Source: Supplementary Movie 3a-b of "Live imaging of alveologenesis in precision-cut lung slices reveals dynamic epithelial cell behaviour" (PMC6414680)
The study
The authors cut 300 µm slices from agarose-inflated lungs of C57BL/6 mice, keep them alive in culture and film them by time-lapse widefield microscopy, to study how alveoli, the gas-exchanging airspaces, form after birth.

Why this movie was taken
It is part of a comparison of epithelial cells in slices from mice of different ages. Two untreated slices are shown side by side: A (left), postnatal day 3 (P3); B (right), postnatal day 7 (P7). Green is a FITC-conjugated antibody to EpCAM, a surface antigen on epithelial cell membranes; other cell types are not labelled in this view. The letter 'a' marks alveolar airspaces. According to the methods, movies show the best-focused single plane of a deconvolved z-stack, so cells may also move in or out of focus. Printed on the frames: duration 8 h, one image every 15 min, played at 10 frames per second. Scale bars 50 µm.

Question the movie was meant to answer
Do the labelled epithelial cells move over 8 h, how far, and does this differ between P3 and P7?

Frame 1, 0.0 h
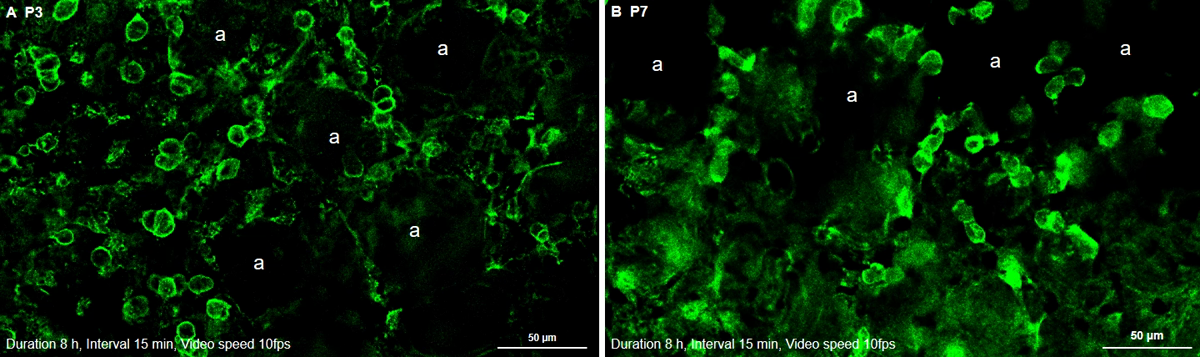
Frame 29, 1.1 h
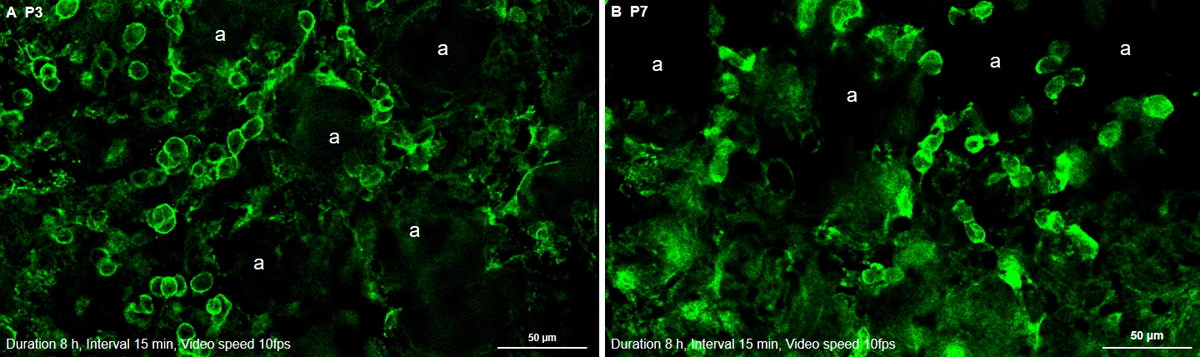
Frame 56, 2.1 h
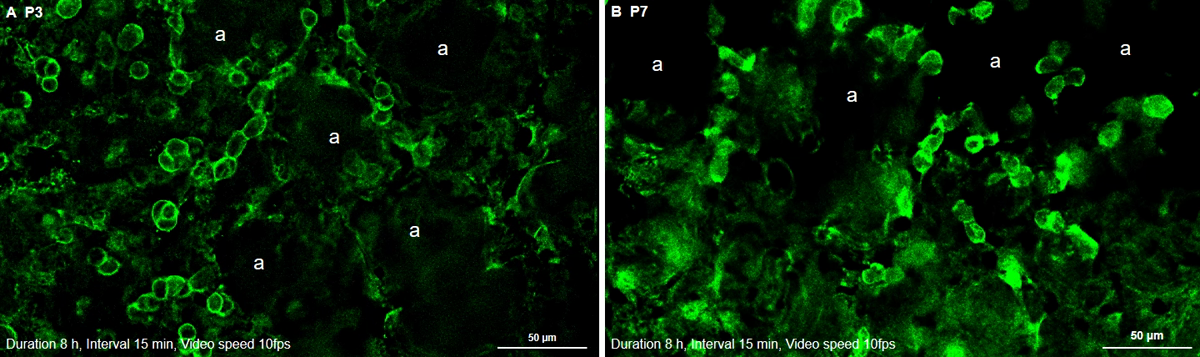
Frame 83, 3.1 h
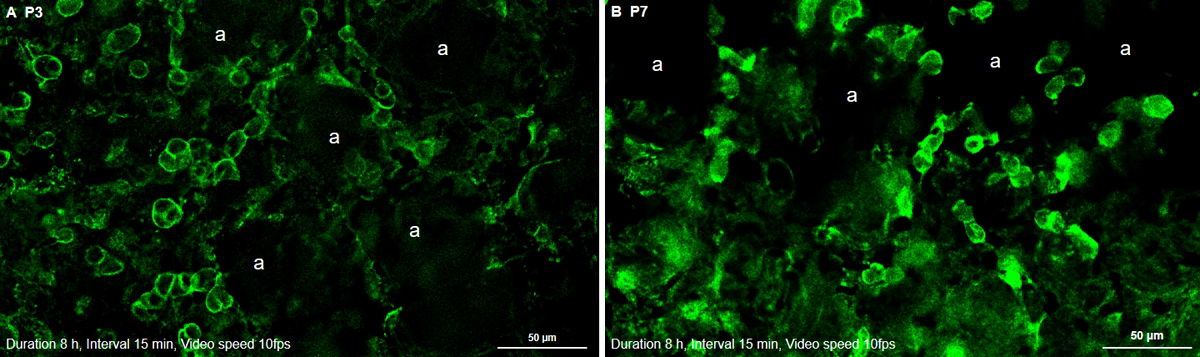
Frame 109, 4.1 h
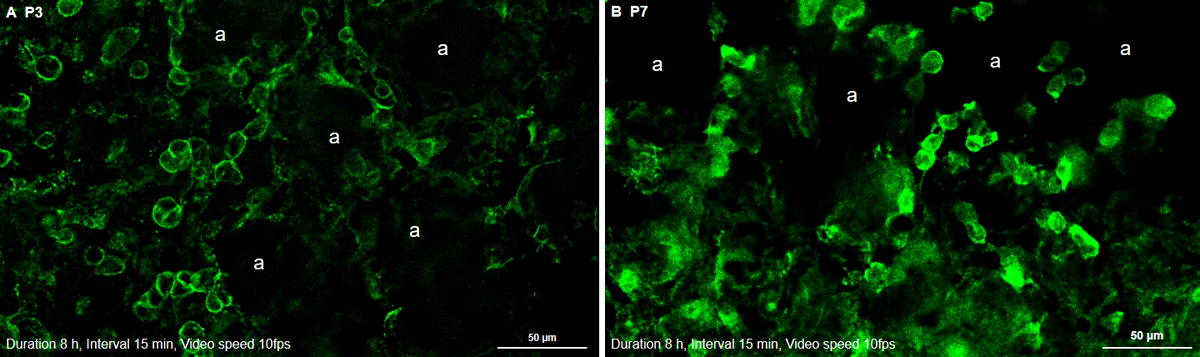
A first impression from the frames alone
Separate compact epithelial cells join into a lasting chain by reaching toward each other, with little movement of their bodies. Seen: the cells begin as singles and pairs. One tapers to touch its lower neighbour by about 0.7-0.8 h, and another lengthens to bridge a gap by about 1.6 h. The contacts persist while the cell centres shift only a few micrometres. Inference: epithelial cells in the young wall may cluster actively through protrusion and adhesion, without crawling. This would be a way to build or hold a cell group while the airspace is being remodelled. Caution: several rings sharpen together near 0.5 h, so focus drift may account for part of the apparent assembly.

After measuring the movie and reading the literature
One lung cell stretches to touch its neighbour
In a slice of newborn mouse lung, one rounded lining cell appears to lengthen over about an hour, close a 6-micrometre gap to its neighbour and stay in contact, a small step in the cell clustering the authors already describe, although a focus shift at the same time cannot be excluded.

The deciding test, following these cells through the z-stack, cannot be run on this single-plane movie. What follows is therefore limited to what one plane shows.

In the newborn lung, rounded epithelial cells sit in short rows along the airspace walls. The first reader proposed that four such cells join into a lasting chain by reaching toward each other. Of the chain's three links, one is seen to form. The second and third cells already touch at the start, and no open gap was measured between the first and second.

The clock also needs correcting. The panels play in turn: P3 runs through its 8 h in frames 1-98 and is then a still picture. The reader's times are about half the true ones.

The one clear event lies between the third and fourth cells. Their gap stays near 6.2 µm for 0.75 h, then shrinks and is closed by 1.5 h. The third cell's near edge moves 5.6 µm in 2 h, its far edge 1.7 µm, and it turns from round to oval. The shared border is visible to 8 h, though the fixed-line gap measure gives small dark stretches again late on. The cell's centre moves about 5.5 µm by 8 h, more than the P3 mean of about 2.9 µm, so bodies do move.

Focus is a serious rival. The field changes most in the first 1-1.5 h, background rises as the gap closes, three chain cells enlarge together, and one ring elsewhere swells by about 14% at 1.5 h. Against it, two isolated rings nearly keep their size, and a lower-left gap closes later, at 2.75 h. I put real stretching at about 50% and focus at 35%.

By eye, joining recurs in the P7 panel, one other P3 slice in 3D and faintly in a DMSO slice; it was not evident in a hazy P14 crop. None of these shows that stretching comes first. The blebbistatin panel could not be used.

The paper already makes clustering a main result, and its reviewers raised both fusing cells in this movie and focal drift. A 2025 4D study shows clustering and actin at the front of extending type II cells. What is left is one measured example. Active protrusion, adhesion and a role in wall building are untested.

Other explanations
1. Focus or tissue drift in z exposing a tilted C3 that already touched C4, about 35%. For: field-wide change in the same window, joint enlargement of C1-C3, a swelling ring, new rings, and a reviewer's identical worry about clustering. Against: two isolated rings nearly constant (a weak test: near its equator a 9 µm sphere hides about 2 µm of shift), one-sided advance (a tilted cell could also give this), a second closure later.
2. Passive pull or slice settling, about 10%. For: change is strongest early. Against: C2 stays put, C4's edge barely moves at first, field shift under 1 µm in-plane.
3. Spreading of the cell with incidental contact, about 5%. For: C3 area rises from 67 to 88-90 µm² by 2.5-3 h. Against: it stays a compact oval to 8 h.

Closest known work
Nearest: PMC6414680 (source, opened): same preparation and age, reports clustering and contact, attributed to migration; not this chain nor stretch-first contact in passages read.
PMC11949025 (opened, passages): 2025 4D imaging of P5 slices; type II cells cluster by mesenchymal rings, extrude, extend and flatten; F-actin at the leading edge of extending cells just before movement. Differs: no pairwise gap closure or chain in passages read.
PMC7658195 (opened, passages): same P3 EpCAM assay; Vangl2 mutants migrate less (1.88 v 2.50 µm). Differs: net tracks only.
PMC5868805 (abstract from search only): new epithelial contacts rely on actin-based protrusions in cultured MCF10A cells. Differs: culture.
Left as new: one measured gap closure, stretch before body shift, in one P3 cell.

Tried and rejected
Ring-diameter tracker: 13 seeds, most failed on touching or irregular cells; the three readable non-chain rings and the one that swells are reported above; a fourth, in the touching bottom row, stays 8.7-9.3 µm to 2 h. Watershed of C4: unreliable. Bottom-right gap line: crossed cell interiors, readings rose to 9.6 µm, discarded. Blebbistatin panel: EpCAM is in patches from its first frame, so outlines cannot be followed. DMSO panel: haze and focus change too strong to count. P14 crop: hazy, weak negative. 3D renders 5A/5D: joining visible, but green signal increases throughout and contacts cannot be scored. No systematic count of all contacts in the P3 field was made.

